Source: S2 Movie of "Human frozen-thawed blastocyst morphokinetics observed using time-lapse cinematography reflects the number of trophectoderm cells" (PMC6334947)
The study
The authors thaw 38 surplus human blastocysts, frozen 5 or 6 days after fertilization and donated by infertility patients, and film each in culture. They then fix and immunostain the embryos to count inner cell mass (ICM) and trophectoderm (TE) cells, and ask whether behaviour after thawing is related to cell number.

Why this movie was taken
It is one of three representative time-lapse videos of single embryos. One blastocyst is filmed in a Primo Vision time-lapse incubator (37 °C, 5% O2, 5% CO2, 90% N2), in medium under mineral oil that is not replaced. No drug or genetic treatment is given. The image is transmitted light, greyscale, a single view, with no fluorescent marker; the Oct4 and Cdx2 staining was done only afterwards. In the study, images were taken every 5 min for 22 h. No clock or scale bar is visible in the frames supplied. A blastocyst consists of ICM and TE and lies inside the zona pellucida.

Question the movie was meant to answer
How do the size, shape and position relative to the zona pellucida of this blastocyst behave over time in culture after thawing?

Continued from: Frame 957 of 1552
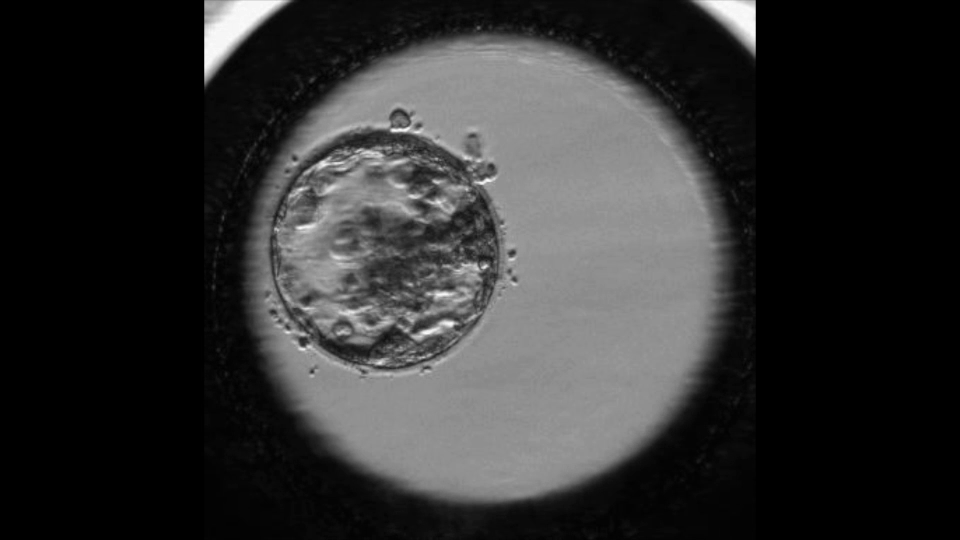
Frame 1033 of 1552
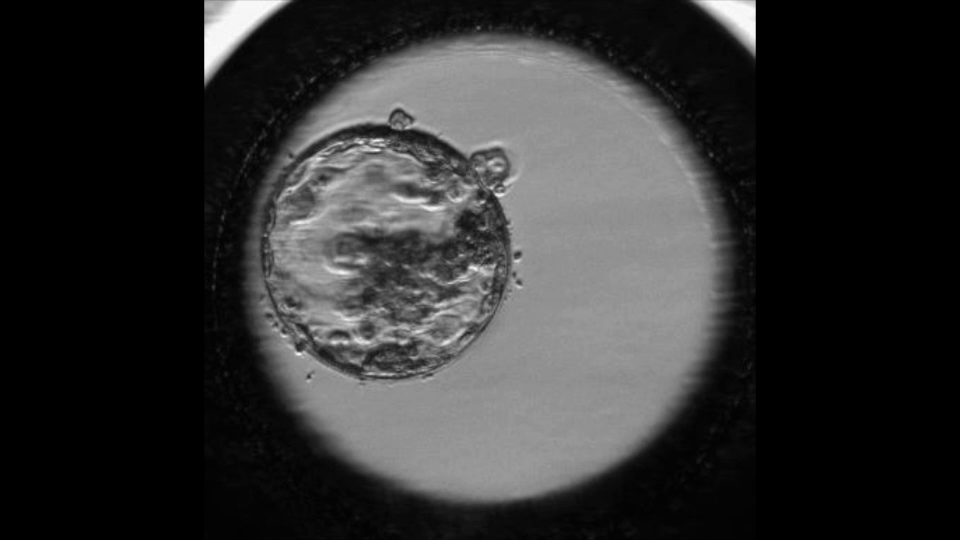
The blastocyst keeps inflating without a visible collapse, and cell material probably now lies both inside and outside the zona at one site. Its diameter rises steadily by about 8%, or roughly a quarter more volume if near-spherical. Bodies attached on opposite sides of the coat move about 5% apart, and the zona thins to a fine line, consistent with continued TE ion pumping against load.

The pale body outside the suspected opening joins the neighbouring bodies early on, and together they become a broad, rounded, multilobed cluster whose lobes rearrange from image to image. Late in the interval, small rounded profiles line up through the wall beneath it. This makes drifting debris less likely and favours cells or TE protrusions squeezing through a narrow breach, though overlap remains possible and most of the embryo is still enclosed.

The blastocoel clears further, the peaked pad at the former bulge flattens again, and large, thin outlines nearby suggest stretched TE. Dark granular material still spans much of the interior, so the ICM remains unresolved.

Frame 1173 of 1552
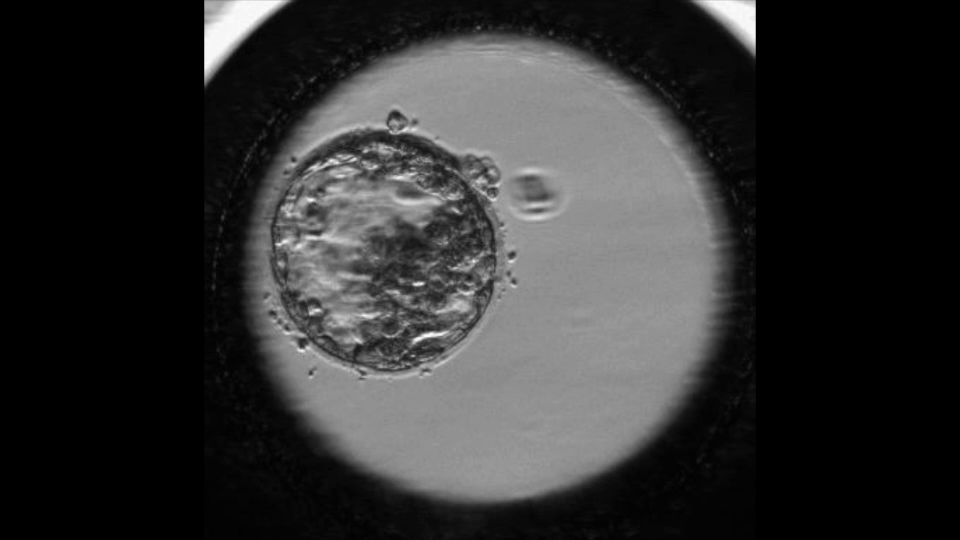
The blastocyst holds near its maximum for most of this interval, with pumping probably balanced by leak and the zona's resistance. It then partly collapses late and quickly. Its diameter falls about 6-8%, roughly 20% of its volume if near-spherical, while the zona recoils 3-4% and thickens. TE junctions probably vented some fluid, though contraction could contribute. Most of the cavity survives, so the leak was probably brief or is still in progress.

During the plateau, rounded cells at the edge of the dark mass merge into it, and the mass gathers against one wall, facing a clear blastocoel. This revives it as an ICM candidate, although deflation blurs its border again and folded TE may contribute.

Outside the zona, the cluster keeps changing shape and a rounded body about a sixth of the embryo's width swells out of it. After this body loses focus, a blurred body extends from the cluster, lies beside it in the next image and is free after that, so the cluster very probably sheds a cell or vesicle. The embryo starts to deflate within the same 10 min or so. Loss of cells that plugged a weak spot could have opened a leak, but the timing may be coincidence. What comes out is shed rather than growing as a fluid-filled bud, which argues against ordinary hatching; a breach in the zona remains unproven.

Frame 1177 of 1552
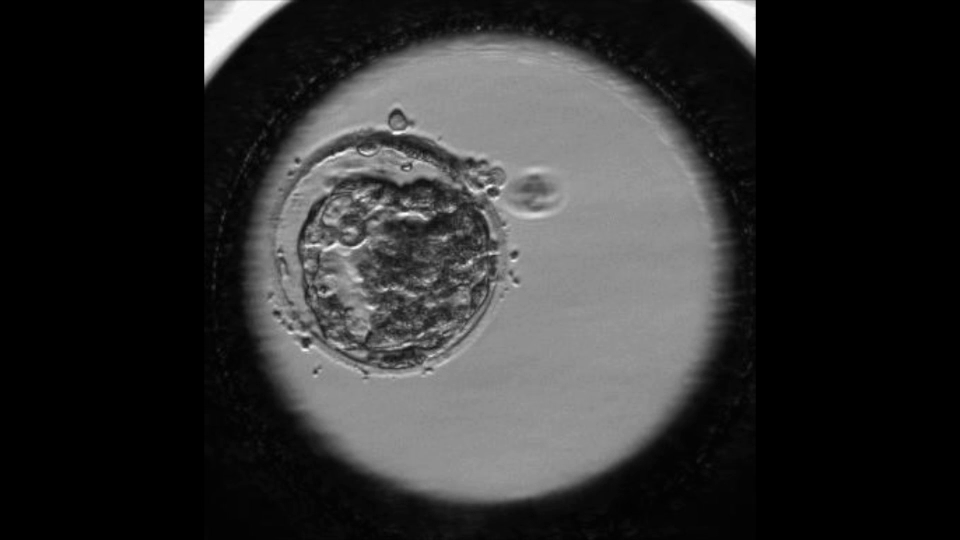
The partial collapse was the opening of a deeper one: the blastocyst keeps losing fluid, so the leak I called possibly brief had not resealed. In a single further time step, about 5 min, its diameter falls at least another 15%, roughly 40% of its volume if near-spherical; from the plateau it has lost about a fifth of its diameter and half its volume. Blastocoel fluid has probably escaped through failed TE junctions, perhaps helped by actomyosin contraction. The zona hardly recoils further, so it has not yet responded to this last loss.

The TE withdraws mainly from the wall beside the cavity and buckles into a notch, while the far wall stays near the zona. This resembles the previous collapse and suggests that the thin mural TE gives way most easily. A narrow pale remnant of blastocoel persists beside rounded profiles; the dark mass now fills most of the embryo, so folded TE again hides any ICM.

Rounded bodies left in the gap, and flattened ones on the inner zona, again point to excluded cells or fragments. The embryo also stays close to the zona under the outer cluster, so cells may tether it there, but no opening is clear.

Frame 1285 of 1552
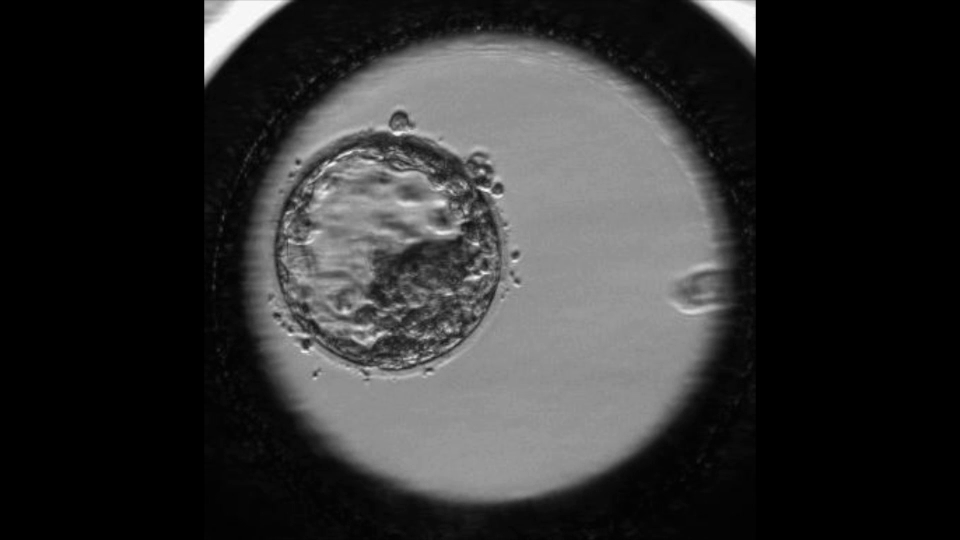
The blastocyst reseals again and pumps itself back up without another visible collapse. The notch in its wall smooths out first, and the embryo then closes most of the gap around it within about 40 min. It goes on growing at much the same pace once it presses on the zona. Its diameter rises by about 17-20%, or roughly 60-70% more volume if near-spherical. The zona first keeps recoiling, by about 2%, while the embryo is small, then is stretched again by about 3%, so bodies on its opposite sides end only slightly farther apart. The new fluid thus fills slack first and later loads the coat.

Fluid opens a broad blastocoel as the rounded profiles along its wall flatten, probably because pressure spreads contracted TE cells. The dark mass draws back against one side and gains a sharper border. Its return there after collapse strengthens it as an ICM candidate, though overlapping TE may contribute.

Cells or fragments in the gap are pressed against the zona again, and a wavy fold returns beside them. The outer cluster does not grow, while the shed, defocused body drifts steadily away across the well, so it is clearly free. Nothing shows hatching.

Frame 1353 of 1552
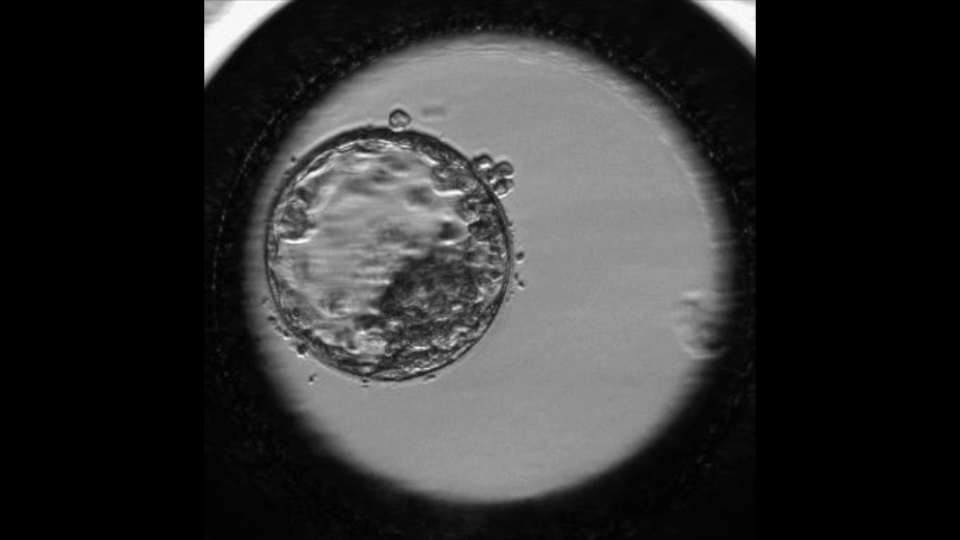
The blastocyst keeps pumping and loads its coat again, with no visible collapse. Its diameter grows gradually by about 7-9%, or roughly a quarter more volume if near-spherical. Bodies attached on opposite sides of the zona move about 5% apart and the coat thins to a fine line, so the new fluid now stretches the zona rather than filling slack. This again fits a resealed TE with continuing ion transport.

The blastocoel broadens as the dark mass draws back into a more compact, rounded block against the same wall. That strengthens it as an ICM candidate, though thick or overlapping TE could still contribute. Much of the rim flattens into thin TE, but rounded cells and a granular clump keep protruding into the cavity. They may be contracted TE or trapped excluded cells.

The outer cluster resolves into about four rounded bodies and sits slightly farther out. Zona stretch, rolling or focus could explain this; a breach remains unproven, and the embryo is still enclosed.

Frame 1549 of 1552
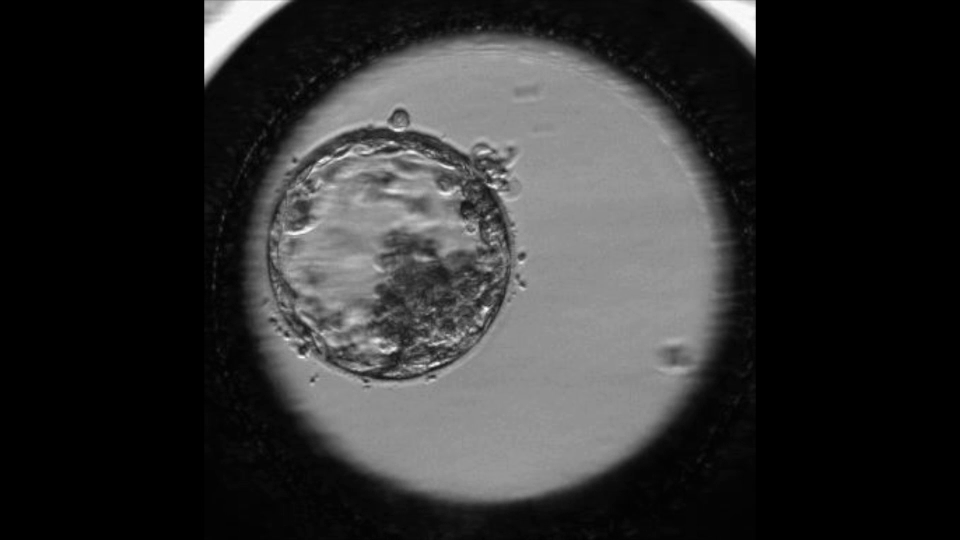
The blastocyst completes one more pump-and-vent cycle and ends the movie still inside its coat. It first swells another 6-7% to its largest size yet, with the zona stretched to a very thin line. After a short plateau it loses about 12% of its diameter, roughly a third of its volume if near-spherical, mostly over some 20 min, and the zona recoils about 5% and thickens. The fall is slower and shallower than the abrupt collapses before it, and most of the blastocoel survives, so the TE probably vented through a limited junctional breach, perhaps with contraction, then resealed. The slower regain of about 6% in diameter, or a fifth in volume, fits continued ion pumping.

The dark mass flattens and spreads along its wall at peak expansion, thickens after venting while keeping the same side, and near the end loosens at its cavity edge. Its constant place makes it a good ICM candidate, but overlapping TE remains possible without staining. Rounded cells still protrude from the wall.

The outer cluster becomes irregular. A clear, pointed vesicle stands out beside it early and is soon gone, and pale, smooth blebs appear at its edge later. This fits cells or fragments blebbing and deteriorating outside the zona, although focus may contribute. Repeated collapse has not prevented re-expansion, and hatching is not seen.

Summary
Each image is held for six file frames, so at the stated 5-min interval 100 frames are about 1.4 h and the movie lasts about 21.5 h (no clock confirms this). A human blastocyst grows by pumping: from other work, TE ion transport draws water inward, tight junctions retain it (PMC3617173), and pressure loads the zona. This embryo began deflated (frame 1), slowly filled its slack coat, and was stretching the zona by frame 177 (about 2.5 h). It then cycled between slow expansion and faster collapse: two partial contractions between frames 177 and 373, the second the deeper; the deepest collapse at 555-577 (about 8 h); one within a single image at 811-817 (about 11.3 h); one over 10-15 min around 1165-1177 (about 16.3 h); and a partial one at about 1465-1489 (20.5 h). Each time it refilled, probably because TE junctions resealed while pumping continued; the mechanism of collapse is not settled (PMC10546075). One main blastocoel gradually cleared, leaving a dark mass on one side that is a good ICM candidate, though folded TE could contribute. It ended about 1.5 times its starting diameter, roughly three and a half times the volume, still inside a thin zona.

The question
The movie answers clearly for size and shape, and partly for position. The blastocyst expanded overall (frames 1, 177, 745, 1173, 1549), with a largest diameter about 1.6 times the start (near 1423), interrupted by six visible contractions, each followed by re-expansion. The deepest cost about 35% of its diameter, nearly three quarters of its volume (555-577), and two others about half the volume (811-817 and 1165-1177); the remaining three were partial. It was smooth and nearly round when full, lobed or notched when empty. It filled the zona when expanded and pulled away in deep collapses, leaving a gap, but its main body never left the coat. Complete hatching did not occur, and no growing fluid-filled bud emerged, unlike in the study's movie of a hatching embryo; slight herniation at the outer cluster remains unproven (817-1173). One unstained embryo cannot relate this behaviour to cell number.

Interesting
1. The zona recoiled about 5% after each deep collapse, partly with a delay of half an hour or so, yet after successive collapses its attached bodies rested about 5%, 8%, 12% and finally 20% farther apart than at the start. Cyclic pressure may stretch a viscoelastic coat irreversibly, or TE enzymes may soften it. The ratcheting is fairly certain, its cause is not. Measure zona stiffness by micropipette aspiration, with and without protease inhibitors.

2. At 817 and 1177 the wall beside the cavity withdrew and buckled while the opposite side stayed near the zona. Thin mural TE may fail or contract locally, or cells may tether the far side. I am moderately sure of the asymmetry. Image junction and myosin reporters with a fluorescent tracer in mouse blastocysts, adding a myosin inhibitor.

3. A faint streak crosses the zona at one site from the start. Tufts came and went there (709-745), a multilobed cluster gathered outside (943-1033), and a body was shed from it (1159-1171) within about 10 min of a collapse. Excluded cells or TE may have squeezed through a small gap, and losing such a plug might open a leak. I am fairly sure of the shedding, but have low confidence in the gap and in any link to collapse. Confocal stacks with zona staining, Cdx2 and a death marker would test it.

